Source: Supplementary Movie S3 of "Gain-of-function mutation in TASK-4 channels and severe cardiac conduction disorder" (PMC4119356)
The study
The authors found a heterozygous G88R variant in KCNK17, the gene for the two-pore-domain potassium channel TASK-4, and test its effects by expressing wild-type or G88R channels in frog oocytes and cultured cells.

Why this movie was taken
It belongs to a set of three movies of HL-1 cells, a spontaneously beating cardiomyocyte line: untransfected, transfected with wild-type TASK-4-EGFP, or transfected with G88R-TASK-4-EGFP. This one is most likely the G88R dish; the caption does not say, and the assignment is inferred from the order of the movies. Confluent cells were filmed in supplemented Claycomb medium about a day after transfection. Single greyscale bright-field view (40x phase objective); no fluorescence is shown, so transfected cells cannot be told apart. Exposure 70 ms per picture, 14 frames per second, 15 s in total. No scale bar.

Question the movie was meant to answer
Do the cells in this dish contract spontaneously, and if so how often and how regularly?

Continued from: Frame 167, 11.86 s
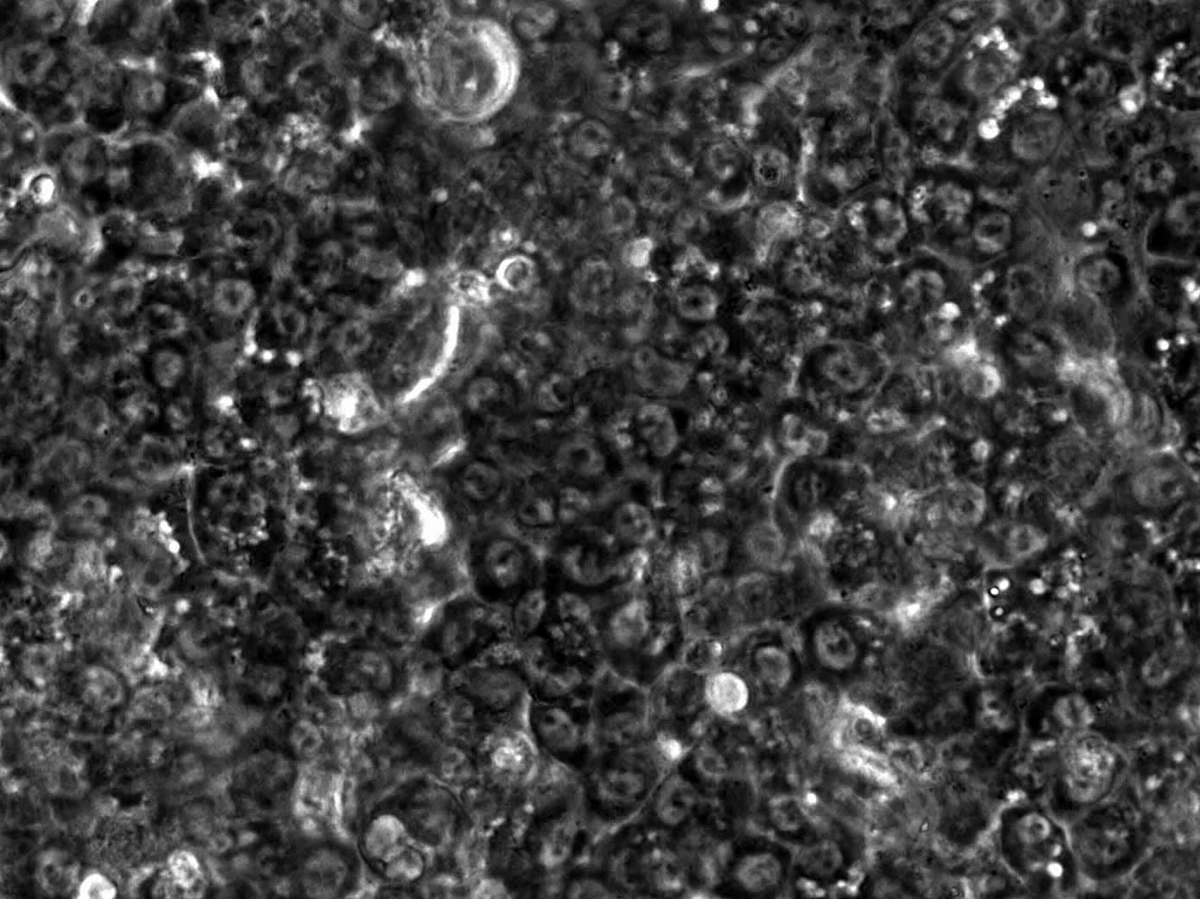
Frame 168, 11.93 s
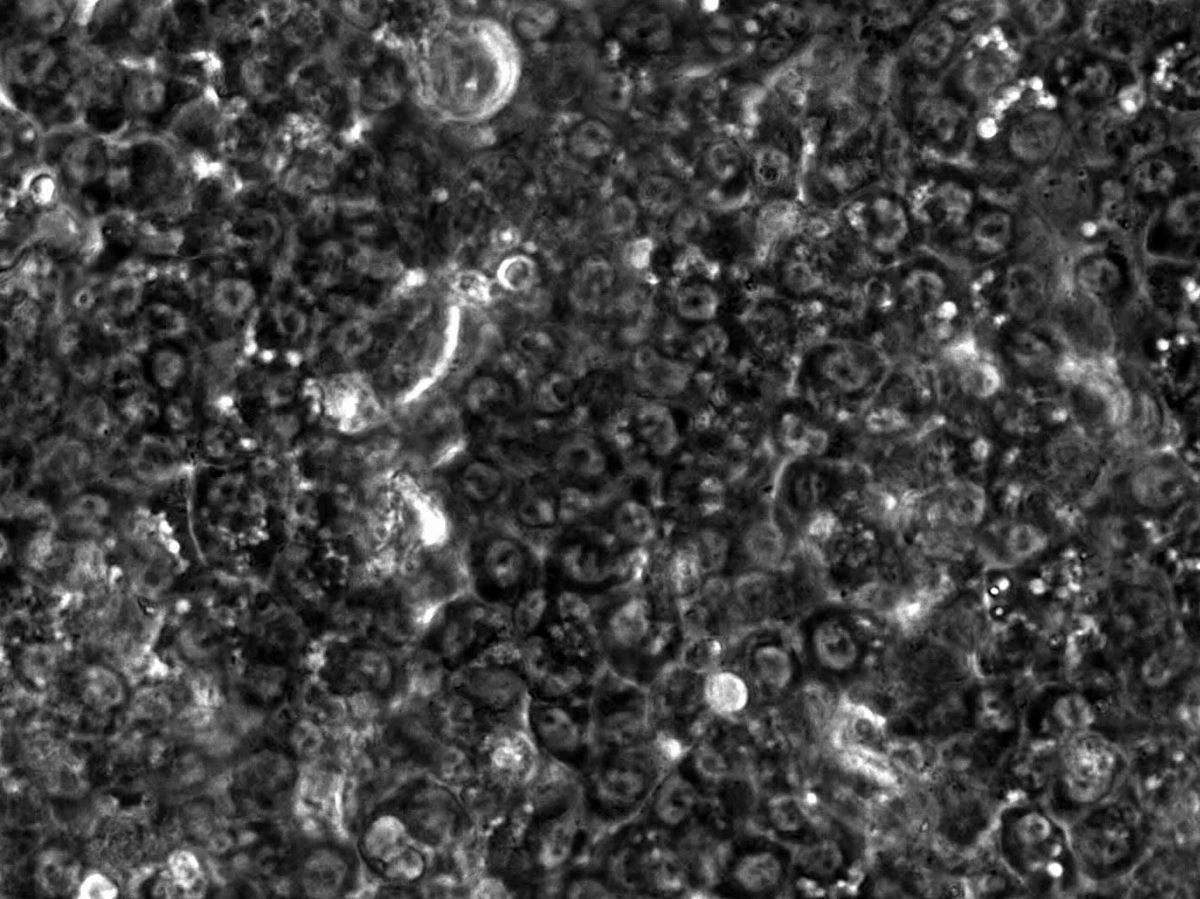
The eleventh contraction begins in this step, on time for the 1.13 s rhythm. Within about 70 ms the packed cells right of centre are drawn toward the middle of the sheet, close to their full extent. Nuclei in the middle and the granular cells left of centre move inward as well, from other directions. The shifts amount to a few hundredths of a nuclear width at most, and the outlying cells remain still.

The direction and place match the earlier beats, as they should if the same myofilaments shorten each time against the same attachments. Nearly the full displacement within a single picture shows that calcium release is rapid and nearly simultaneous across the field. Potassium leak would be expected to act mainly on the approach to threshold, so a twitch of normal speed once threshold is reached is compatible with it. Recoil has not yet been seen.

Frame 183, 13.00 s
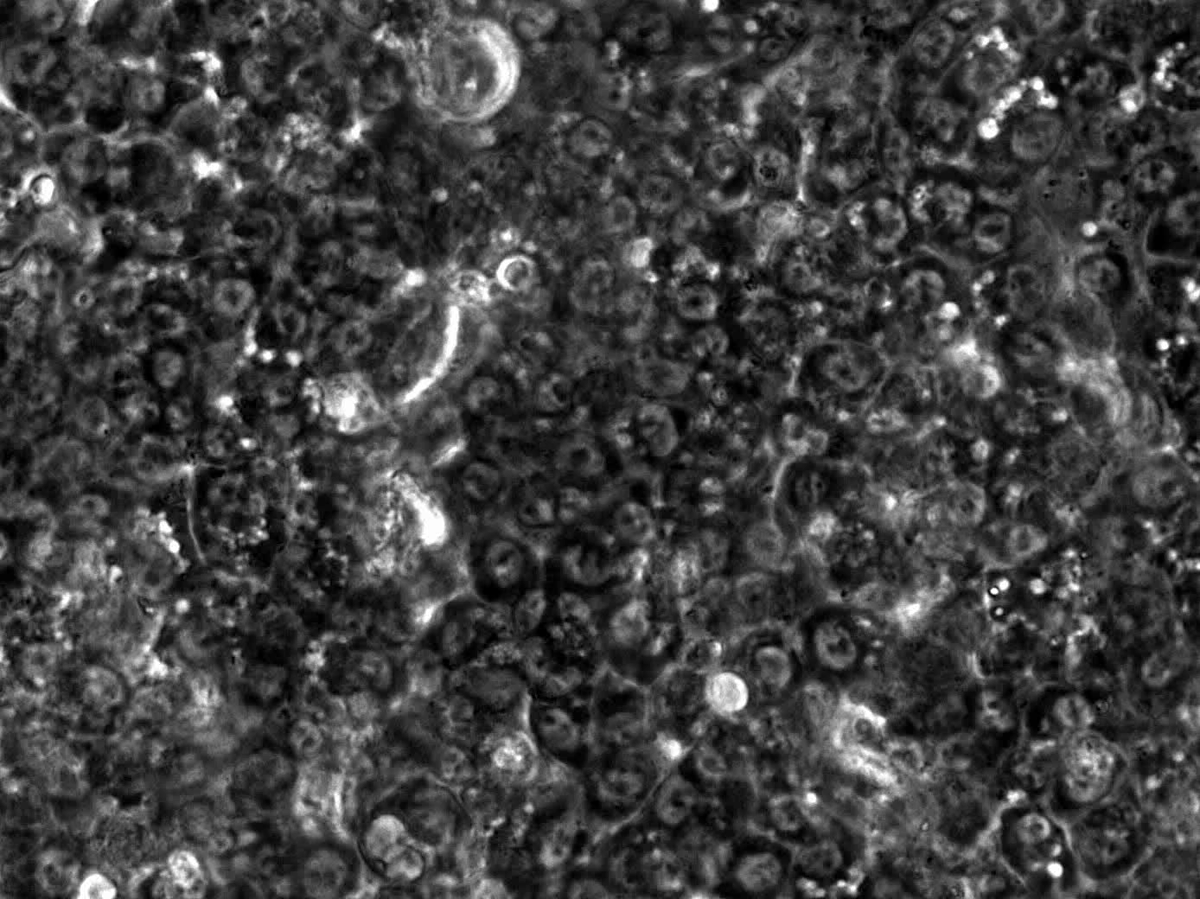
The eleventh contraction relaxes, and the sheet then rests until 13.00 s. Cells on both sides of the middle are still pulled in at 12.00 s, have mostly moved back outward by 12.07 s and are at rest by 12.14 s, as expected once calcium is pumped back into the sarcoplasmic reticulum and the myofilaments release. Nuclei and granules then hold their positions.

The rest after relaxation lasts about 0.85 s, or three quarters of a cycle. Relaxation is complete each time, so calcium reuptake and extrusion keep up easily at this pace. The length of the cycle is set by the long diastolic pause and not by slow relaxation. That is the phase in which an added potassium leak, or weak pacemaker current, would slow the rhythm; the movie does not separate the two.

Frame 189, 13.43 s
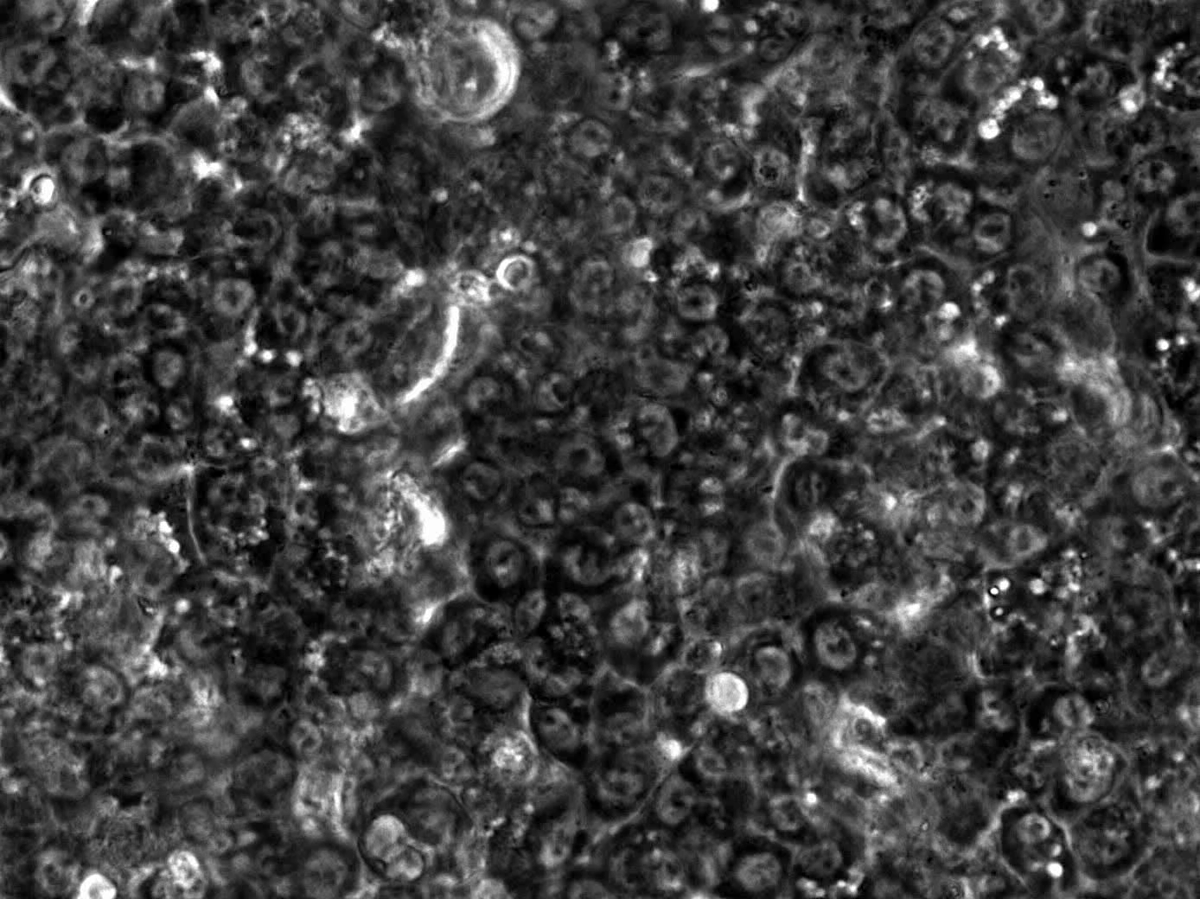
The HL-1 sheet beats for the twelfth time at the start of this interval. Shortening is greatest at 13.07 s, still strong at 13.14 s and largely gone by 13.21 s. Granules right of centre and the granular cells left of centre again converge and recoil, and all hold still through 13.43 s.

The interval from the eleventh beat is about 1.13 s. The size of the twitch is close to that of the first beats, so over this recording the sheet neither warms up nor runs down. Rhythm and force both look stable, which makes acute injury to the moving cells unlikely, although the scattered rounded cells could still reflect some stress after transfection. Whether G88R sets the slow pace cannot be judged from this dish alone.

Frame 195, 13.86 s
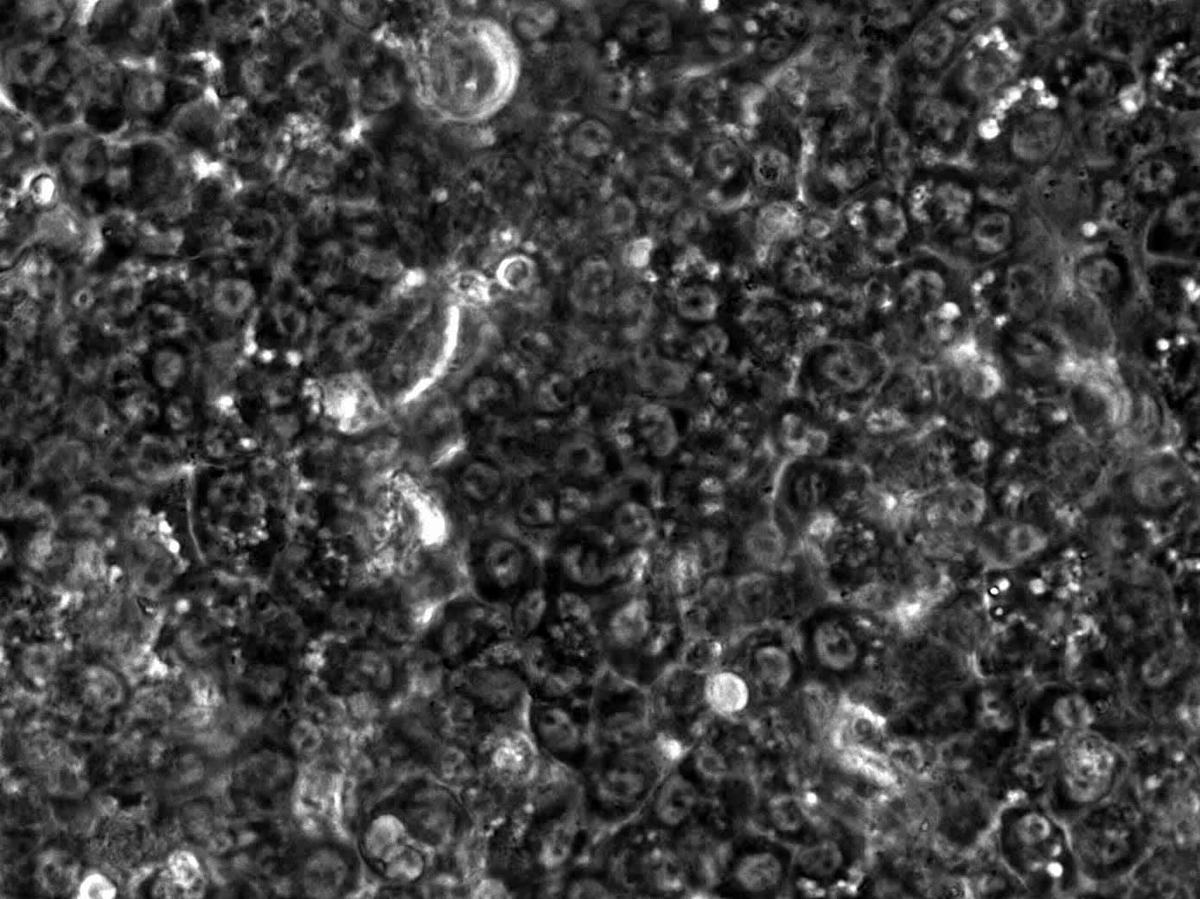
The HL-1 sheet stays mechanically at rest from 13.43 to 13.86 s, so its myofilaments have presumably relaxed with cytosolic calcium low. Among the granular cells left of centre, the bright granule mass, the thin curved border and the surrounding nuclei keep their spacing, and the cells right of centre are equally still.

This is again the diastolic part of the cycle. The twelfth beat was at 13.07 s, so the next is due near 14.2 s. The granular cells are not a silent region: they have moved with every beat so far, though about half as far as the cells right of centre. Weaker shortening of their own, firmer attachment, or passive pulling by stronger neighbours could each explain that difference.

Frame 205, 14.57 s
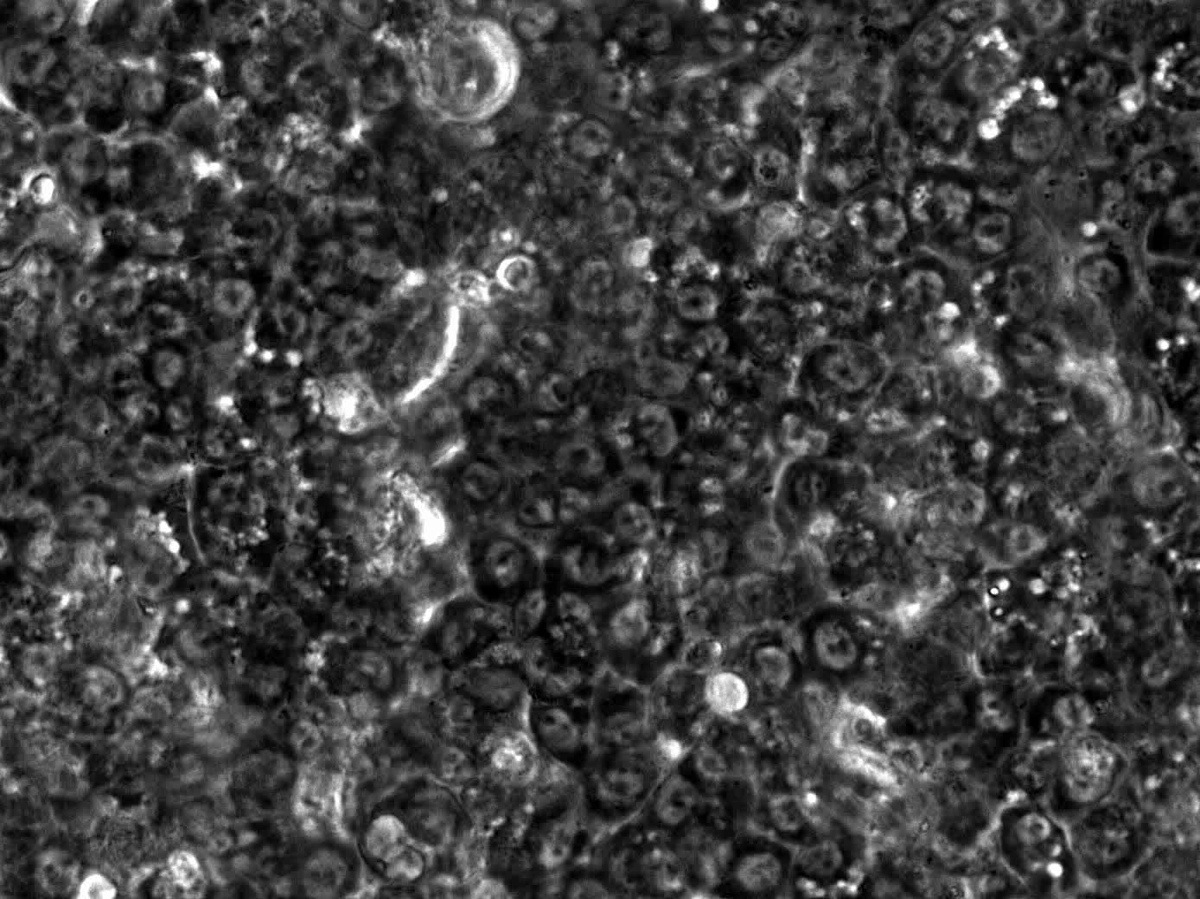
The cells contract for the thirteenth time in this interval. Shortening starts at 14.14 s, peaks at 14.21 s and is nearly reversed by 14.36 s, after which the sheet is still again through 14.57 s. The pull converges on the middle of the sheet as in every previous beat.

The interval is again about 1.13 s. Thirteen beats are now visible, spaced so evenly that their timing departs from a fixed rhythm by no more than about 10 ms, less than one picture. The sheet therefore beats spontaneously, regularly and slowly, with weak shortening over more than half of the field. A stronger potassium leak could lengthen diastole and give this pace; attributing it to G88R needs the untransfected and wild-type dishes.

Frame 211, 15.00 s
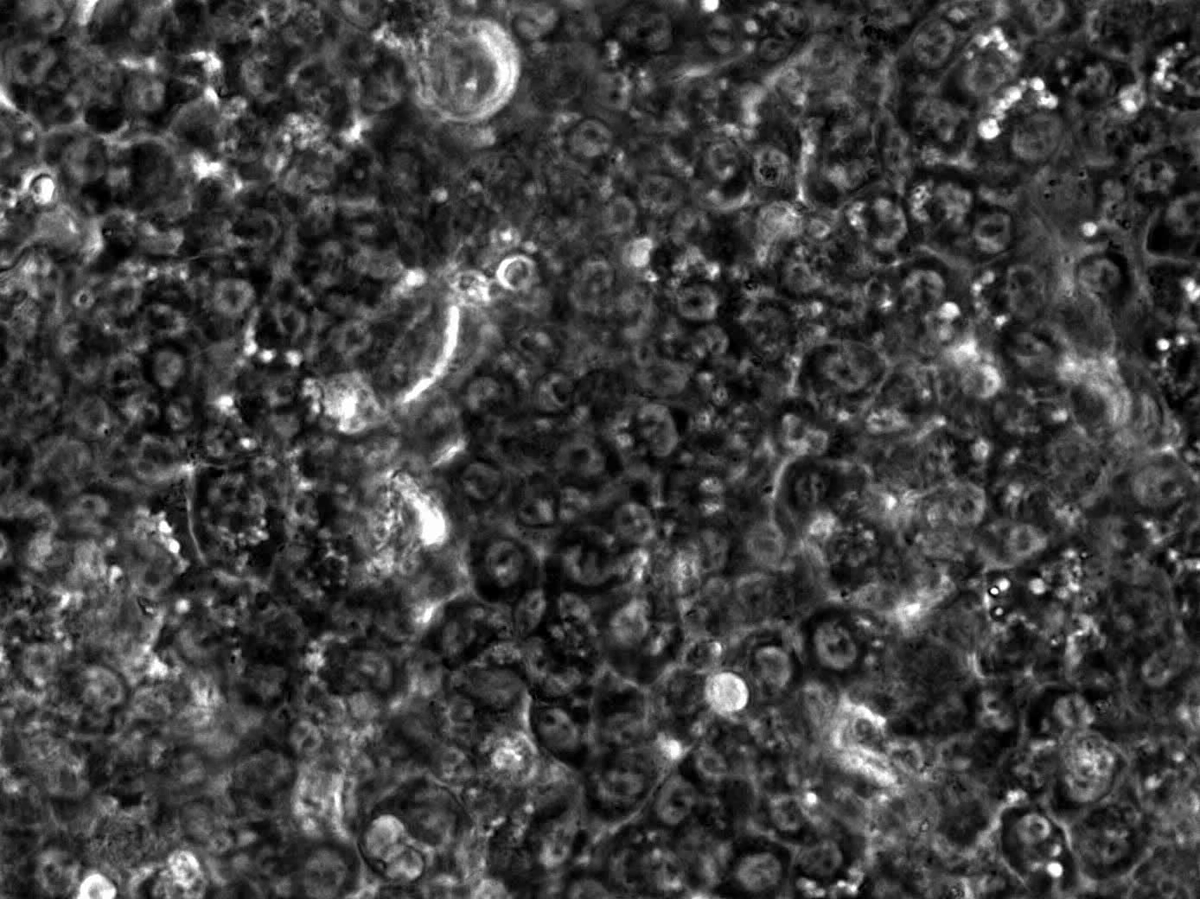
The HL-1 sheet ends the recording at rest, in the diastolic part of its cycle. From 14.57 to 15.00 s the packed nuclei in the middle of the sheet, the granular cell beside them, the rounded cell below and the cells right of centre keep their spacing.

The last beat was at 14.21 s and the next would be due at about 15.35 s, so the movie simply stops before it. In all, the dish contracted thirteen times in 15 s, at about 53 beats per minute, without a skipped or extra beat. Stronger potassium leak through G88R TASK-4 would favour such a slow pace by delaying the approach to threshold. Native variation between cultures or transfection stress could do so too, and only comparison with the untransfected and wild-type dishes could help separate these.

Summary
HL-1 atrial cells beat when pacemaker and calcium currents bring the membrane to threshold, calcium is released from the sarcoplasmic reticulum, and gap junctions spread excitation. Extra TASK-4 potassium leak should oppose that depolarisation. In this dish the confluent sheet contracts thirteen times in 15 s, with peaks at about 0.7, 1.8, 3.0, 4.1, 5.2, 6.3, 7.5, 8.6, 9.7, 10.8, 12.0, 13.1 and 14.2 s.

Each beat has nearly the same pattern: cells right of centre, in the middle and left of centre are pulled toward the middle of the sheet and recoil, while two outlying regions hardly move. The converging directions exclude a stage shift. Displacement is at most a few hundredths of a nuclear width, so the beats are easily missed by eye. Shortening takes about 0.1 s, and the whole twitch about a quarter of a second. Between beats the sheet rests completely.

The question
Yes. The cells contract spontaneously, at 53 beats per minute, with a mean interval of 1.13 s. The rhythm is very regular: no beat is skipped or added, and timing departs from a fixed period by no more than about 10 ms. Slight periodic flicker from the video encoding recurs every 0.86 s, a different period, and does not move the cells.

The companion movies, measured in the same way, beat at about 166 per minute (Movie S1) and 117 per minute (Movie S2), both regularly. If the order of the movies is untransfected, wild-type TASK-4 and G88R, the rate falls with the channel and further with the variant. That fits extra potassium leak. A review reports that TASK-4 gain of function hyperpolarises spontaneously beating cells and slows their upstroke (PMC13295145). But each condition is a single field, the assignment of the dishes is inferred, and culture differences could also alter rate. Neither membrane potential nor channel expression is visible.

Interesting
First, this dish is slower but not obviously weaker or less regular: typical displacement per beat is similar in the three movies. This would fit a leak that lengthens diastole while leaving calcium release intact. Other HL-1 clones show spontaneous electrical activity at 1 to 1.5 Hz (PMC3938655), just above this dish. Confidence is high for the rates of these three fields, low for the cause. Replicate dishes, voltage imaging and a TASK-4 blocker would test it.

Second, nearly the whole moving region contracts within one picture; combining the thirteen beats, cells right of centre lead those in the lower middle by perhaps 15 ms. Transfected cells need not be the majority to slow everyone, because leaky cells could load their neighbours through gap junctions. Confidence is moderate for the lag, low for its meaning, since mechanical pulling could also cause it. Fast calcium imaging with EGFP would link timing to channel expression.

Third, the granular cell below mid-sheet slowly changes internally: its bright, initially ring-like granule mass rearranges from about 3 s onward. It is one of the largest slow changes in the field and strictly local, so focus drift is unlikely. Vesicles or lipid droplets may be moving, or the cell may be rounding. Confidence is moderate for the change, low for its cause. Longer imaging with organelle and viability dyes would help.

